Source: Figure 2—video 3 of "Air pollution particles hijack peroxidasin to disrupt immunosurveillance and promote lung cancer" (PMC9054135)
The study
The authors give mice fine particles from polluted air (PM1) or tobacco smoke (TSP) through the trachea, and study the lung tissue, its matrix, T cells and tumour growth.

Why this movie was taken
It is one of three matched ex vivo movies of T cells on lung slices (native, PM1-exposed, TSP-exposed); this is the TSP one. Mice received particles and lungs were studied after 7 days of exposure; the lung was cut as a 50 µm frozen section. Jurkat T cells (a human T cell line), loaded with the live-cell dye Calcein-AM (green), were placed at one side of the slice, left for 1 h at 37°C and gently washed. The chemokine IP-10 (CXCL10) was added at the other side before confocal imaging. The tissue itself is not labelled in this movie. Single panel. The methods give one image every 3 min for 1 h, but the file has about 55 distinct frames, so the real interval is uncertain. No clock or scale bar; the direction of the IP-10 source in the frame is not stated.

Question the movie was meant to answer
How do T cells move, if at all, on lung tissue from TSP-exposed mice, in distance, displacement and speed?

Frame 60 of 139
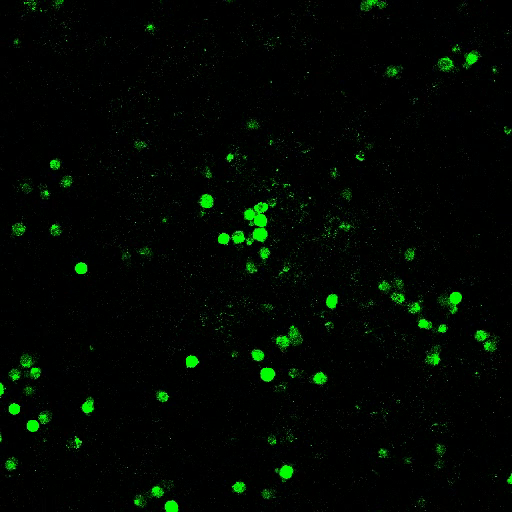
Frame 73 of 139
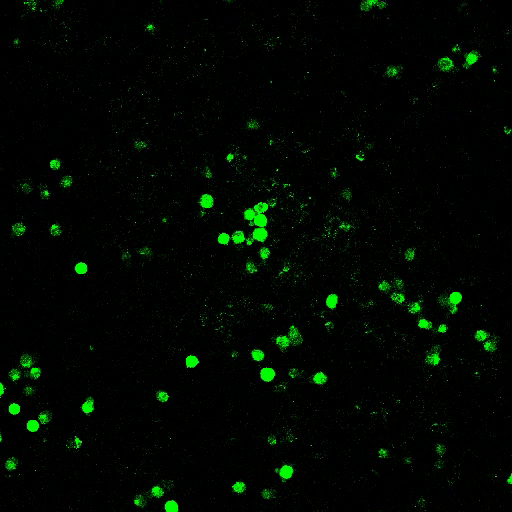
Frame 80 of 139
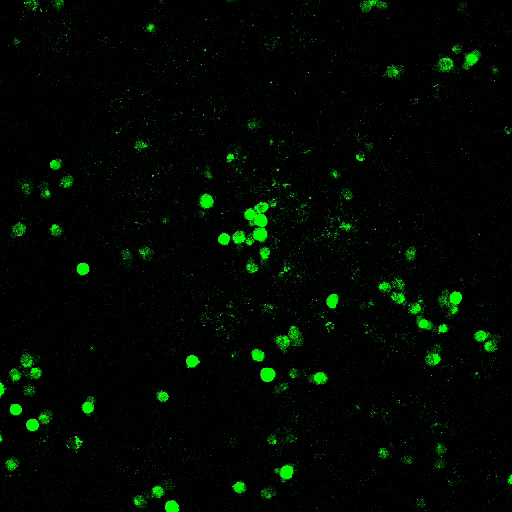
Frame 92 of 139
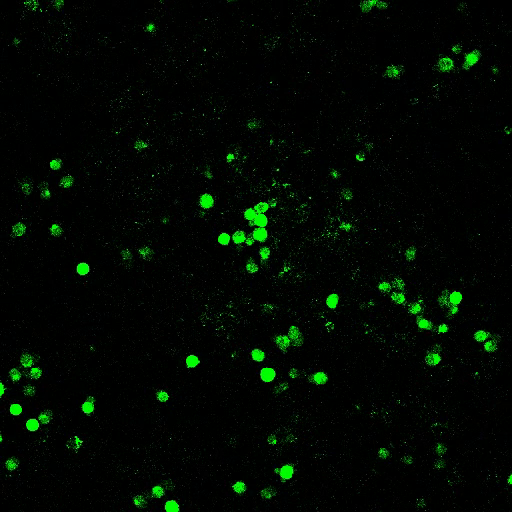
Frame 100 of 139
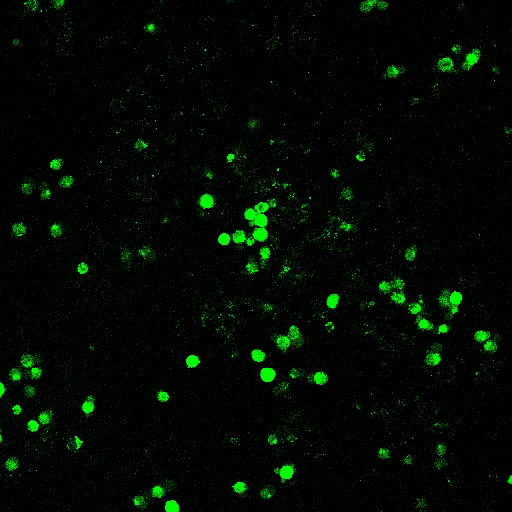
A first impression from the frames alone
Three T cells dim in a stepwise way after small shifts, while most of the population holds or gains Calcein. Frames: one lower-left cell loses a bud by frame 60. It and the isolated cell each shift slightly the same way by frame 80, although they lie many cell diameters apart, and a neighbour shifts less and in another direction. All three dim at frame 100 and again at 120, the second lower-left cell losing most at the later step. Most bright cells elsewhere stay filled. Known: Calcein leaves a cell when its membrane fails. Inference: weakened attachment may come first and dye loss second, as in a staged death of poorly anchored cells. Alternatively, loose cells may be tilting and lifting out of the optical section. The shared direction also fits local flow.

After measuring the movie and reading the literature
Three loosely held T cells spill their dye
Three T cells that had been shifting slightly on smoke-exposed lung tissue lost much of their dye within the same interval, and a short-lived glow appeared around them, which suggests that dye leaked out through failing membranes rather than the cells drifting out of focus.

First, the limits: the movie has no death dye and no z-stack, so membrane failure is inferred, and the proposed rule "shift first, leak later" came out against in the other movies.

What is seen is solid for three cells. The file holds seven real images. Between the fifth and sixth, 3 of 57 trackable cells fall to 0.48, 0.63 and 0.77 of their signal while the median rises to 1.06; by the seventh they are at 0.42-0.55. The other 10 of 13 saturated bright cells hold. Remnants are smaller, mottled and sharp-edged. A fourth, dimmer cell elsewhere fades earlier and gradually.

A T cell with an intact membrane keeps its Calcein. The best sign that these cells let it go lies outside them. At the moment of loss, background rises 2.6-4.6-fold around the two sites, then falls at the next image while the field brightens. Of 5,643 overlapping positions elsewhere, none shows such a fold change, although a bright central tissue region has a relatively weaker rise and fall, and two positions there match the isolated cell in absolute terms. The glow holds about 26k units against about 34k lost, the same order but not a true balance. The fourth cell makes no glow and may simply leave focus. I put dye release at 0.85 for the three.

The shifts are real too: these are the three largest movers of 47 (2.3-3.7 pixels, median 0.76), while 12 left-side neighbours stay within a pixel. The first reader was wrong that one shifts less; it shifts most. Only one has a bud. Why they shifted is untested: weak attachment, flow on loose cells, or blebbing of already dying cells all fit.

Elsewhere, dimming of bright cells appears in 4 of 5 opened movies, native included, so it is not special to TSP. Among isolated native cells, losers had moved slightly more (0.62 v 0.38 pixels, p=0.011) but large shifts were rarer among them (7% v 13%); the two PM1 movies give two events each, no significant difference, and TSP+PBS none. No halo excess was found in native or PM1, though crowding and clipping weaken that test.

The source paper's passages, Figure 2 and its supplements 3, 8 and 9 show migration, collagen and schemes, with no viability measure found. Calcein loss from single dying cells, at once or partial then slow, is already described in PMC2980494. What remains is a caution from three cells: a small shift on such a slice need not be migration.

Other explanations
1. Cells lifting out of the optical section (0.1): fits small shifts and a smaller profile. Against: the halo extends tens of px and fades while the cells stay dim; remnants stay sharp; adjacent dim cells hold. Only a z-stack could exclude it. It is the likelier reading for the fourth cell (250,125), which fades without a halo.
2. Field-wide gain, illumination or focus change (0.03): field mean rises 5.7->10.3 and could help explain the central tissue signal, but does not make three saturated cells dim.
3. Bleaching (0.02): 10 of 10 other saturated bright cells are unchanged.
The following concern why the cells shifted or leaked, and can coexist with dye release:
4. Flow moving loose cells (0.3): A and the isolated cell share a vector; B does not; 12 anchored left-side neighbours barely move.
5. Death-related blebbing moves an already dying cell (0.3): only 1 of 3 shows a bud.
6. A shared local trigger (0.2): all three losses fall in one interval on one side, but bright cell (87,407) nearby is unharmed. Untested.

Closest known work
PMC2980494 (opened) is nearest: Calcein-labelled cells lose dye on death, either almost at once or as an initial partial drop followed by slower leakage; some swell. Same: single-cell Calcein loss of both patterns. Differs: microwells, no lung slice, and passages read do not mention a prior shift or halo. What is left as new: only this instance, on a lung slice, with prior shifts in 3 cells.
PMC3464457 (opened): Calcein leaks when the membrane is compromised; slope gives rate of death.
PMC6288192 (opened): Jurkat apoptosis through blebbing and disassembly, then secondary necrosis; other inducer and label.
PMC4600956 (not opened; abstract): T cell imaging in human tumour slices, on migration.
PMC12401683 (not opened; abstract): NINJ1 and secondary necrosis.

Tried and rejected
Whole-field drift (subtracted), gain, bleaching, interpolated frames (7 true images). Automatic all-cell shift-before-loss gave small p in native and TSP+collagenase but tracking hops contaminate it. On isolated bright cells: native median 0.62 v 0.38 px, p=0.011, yet large shifts fewer among losers; PM1 2 events p=0.45; PM1+PBS 2 events p=0.27; TSP+PBS no events. The main-movie p=0.0096 counts one cell twice and is not used; the ranking is post hoc. Halo in other movies: negative in native and PM1, neither a clean test. Halo null in this movie: my first sample of 1,500 points had a maximum 2.89, above the isolated cell's 2.7; a denser grid placed it in the bright centre. Grid positions overlap, so counts are not independent p-values. Pre-loss swelling is not specific: most bright cells' areas grow. The first crops in a check were partly off target and replaced in a check.

